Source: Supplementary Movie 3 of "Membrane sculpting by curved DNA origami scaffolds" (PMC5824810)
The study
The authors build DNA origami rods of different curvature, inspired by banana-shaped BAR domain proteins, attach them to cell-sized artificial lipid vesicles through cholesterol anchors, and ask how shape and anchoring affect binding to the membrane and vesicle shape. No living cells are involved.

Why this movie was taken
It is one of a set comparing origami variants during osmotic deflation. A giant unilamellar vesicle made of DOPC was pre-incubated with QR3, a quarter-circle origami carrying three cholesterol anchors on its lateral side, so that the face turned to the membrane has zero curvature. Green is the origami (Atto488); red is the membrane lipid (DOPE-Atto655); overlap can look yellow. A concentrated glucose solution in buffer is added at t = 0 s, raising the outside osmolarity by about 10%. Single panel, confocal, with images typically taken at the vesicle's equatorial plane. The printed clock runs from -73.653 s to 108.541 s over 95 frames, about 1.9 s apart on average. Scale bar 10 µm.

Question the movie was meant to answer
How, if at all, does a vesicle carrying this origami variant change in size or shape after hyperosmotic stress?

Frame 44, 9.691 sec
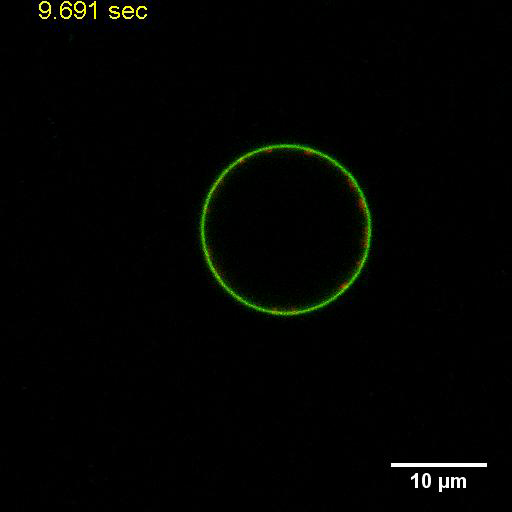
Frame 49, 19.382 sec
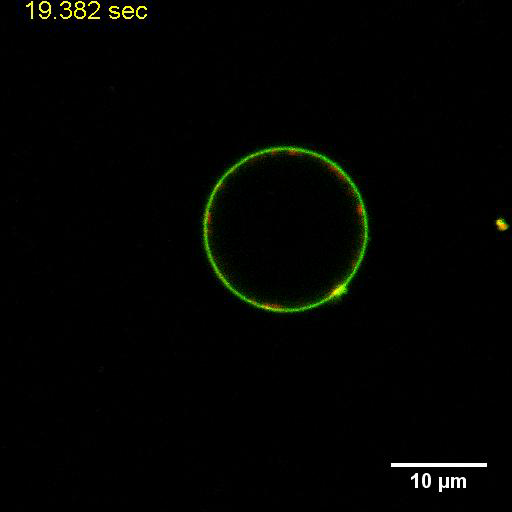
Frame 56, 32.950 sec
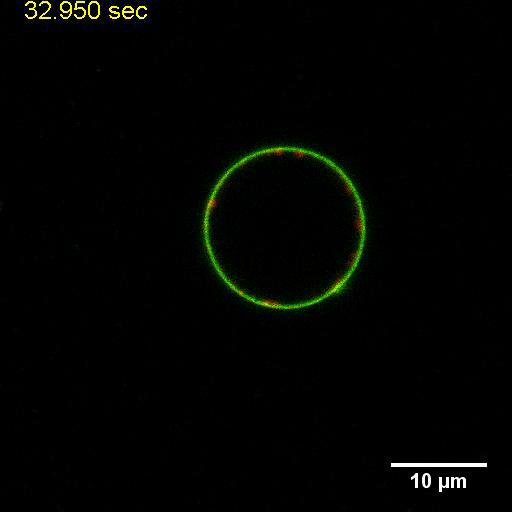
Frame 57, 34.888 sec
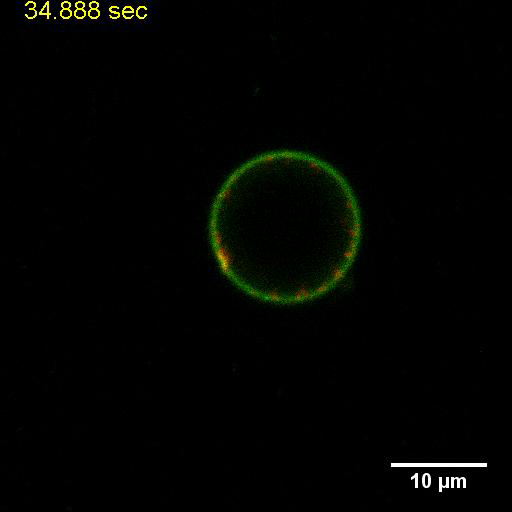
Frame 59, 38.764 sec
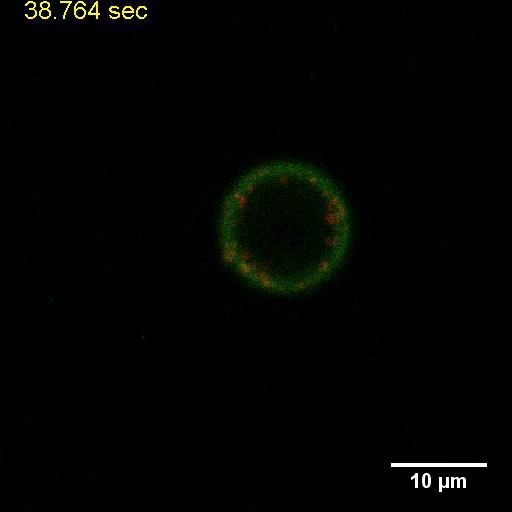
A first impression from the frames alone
Deflation leaves lipid-rich, QR3-poor inward stores on a membrane that stays round. Seen: before glucose the inner face carries a few stray lipid-dye specks. From 9.7 s it carries about a dozen or more discrete patches, and they remain to the end. They hold much less QR3 for their lipid than the rim does. In the oblique cut at 38.8 s many lie toward the lumenal edge of the QR3 band, where a structure on the inside would project. Inference: spare bilayer may be tucked into inward buds or tubes too narrow to admit the rigid origami, so the membrane is sorted into a coated outer surface and bare stores. A coat crowded on the outer leaflet would normally be expected to favour outward bulging, so the inward direction is notable. Companion Q0 vesicles also gain lipid lumps, so bound origami is not required. Adhering lipid debris remains an alternative.

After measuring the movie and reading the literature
Shrinking vesicle gains uncoated lipid spots inside
In the one filmed vesicle carrying this flat-binding DNA coat, losing water left it round but with over a quarter less visible surface, about a dozen lipid-rich spots nearly free of DNA coat on its inner face, and a denser coat on the outside.

A vesicle losing water keeps its membrane, so if it stays round the surplus bilayer must go somewhere. The source paper says QR3 vesicles show no significant deformation. The one QR3 vesicle filmed shows more. Its radius falls 15.7% while the outline stays circular, so 29% of the visible area disappears and volume falls to 0.60. The rim stays sharp, so this is not defocus.

From the first visible frame after glucose, lipid-rich patches line the inner face: about 12 per frame against 1 before, and none on the outer side. A ratio-based method agrees, 0-3 before and 9-13 after, all inside. Patches sit 0.3-0.4 µm inward and carry about 4% or less of the rim's origami per lipid. They drift along the contour. The observation is confirmed, though frame 59 is weak evidence and the onset lies in a black gap.

The tests that would decide the cause, bleaching, external dye, z-stacks and re-swelling, cannot be run here. The one available mass balance did not close: total red rises 1.90-fold, more than conserved area predicts. Other measurements also count against a clean story. Patch-free lipid rises 1.20-fold, so part of the coat's 1.49-fold rise may be brightness or focus. Inner red and inner green correlate at 0.49, so patches are poor in QR3, not proven empty. QI3 does not concentrate its coat comparably (1.08x and 1.13x).

With those limits, the best reading, about 65% likely, is that spare bilayer is stored in small inward folds poor in QR3. The coat's rise fits its retention on the outer sphere (area factor 1.41); in Q3, where coated tubes leave, rim green hardly changes. Why QR3 is absent is untested. Lumenal debris is the main rival, but no free specks were seen before glucose; rupture in the gap is another.

Repetition is partial: 1 of 3 other movies. Both QI3 vesicles gain red inner blobs, but are crumpled; Q0 has few and Q3 shows no rise. The paper's QR3 stills show no array. No claim beyond this vesicle is made. Shrinkage far exceeds the 3% of a mixed 10% step and matches near-undiluted glucose (inference).

The nearest paper opened, PMC10859933, already shows inward storage in bare vesicles under the same trigger, and PMC8564416 shows lumenal tubes lacking some outer labels. In seven searches I did not find coat-poor inward stores beneath a DNA origami coat. It is a new case of a known kind, and qualifies 'no deformation' for this vesicle only.

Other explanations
1. Lipid debris already in the lumen settling on the inner face: about 17%. For: such lipid would be coat-free; a few inner specks exist before glucose; extra lipid would explain the red overshoot. Against: no free lumenal specks in 34 frames before, a tenfold rise in patches, and the lost area still needs a home.
2. Lipid fragments formed in a brief rupture and resealing during the black gap: about 12%. For: gap unseen; bursting reported in 5 of 40 vesicles without bound origami. Against: smooth radius relaxation after the gap; many small patches.
3. External debris sticking on: about 3%. Against: outside particles carry origami (yellow); outer count 0.
4. Optical, display or compression artefact: about 3%. Against: aligned rim peaks, narrow rim, zero outer count, independent drift. It may still distort absolute brightness.

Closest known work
PMC10859933 (opened), nearest: hypertonic glucose on sucrose-filled POPC vesicles produces inward spherical buds holding the excess area. Same trigger and inward direction. Differs: buds of about 2 µm radius, no coat.
PMC8564416 (opened): plasma-membrane vesicles store area in lumenal nanotubes, which were negative for transferrin and annexin A5. Same idea of stores lacking an outer label; differs in membrane, no DNA coat, no filmed onset.
PMC6081385 (opened): deflated DOPC/DOPG vesicles carry inward nanotubes; pure DOPC had no preferred direction; no coat.
PMC8785185 (opened): DOPC under glucose becomes prolate, then makes inner daughter vesicles on rinsing.
PMC12511405 (abstract only): DNA origami shells drive coated buds, the opposite sorting.
LEFT AS NEW: inward stores poor in coat beneath a DNA-origami-coated, round DOPC vesicle, with a denser coat outside, in one vesicle.

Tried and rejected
Chromatic offset or out-of-equator imaging as the cause (rejected: aligned peaks, narrow rim). Frame 59 as proof of inwardness (rejected: height confounds it). Lipid mass balance (did not close: red x1.90). Inside/outside counts in a check were invalid because rim depth came out as NaN; redone in a check. Expecting fine inner patches in every deflated vesicle (not supported: few in Q0, no rise in Q3). Expecting the coat to concentrate in QI3 as in QR3 (not supported: green per contour length only 1.08x and 1.13x in its two vesicles; crumpled shape and defocus limit this comparison).

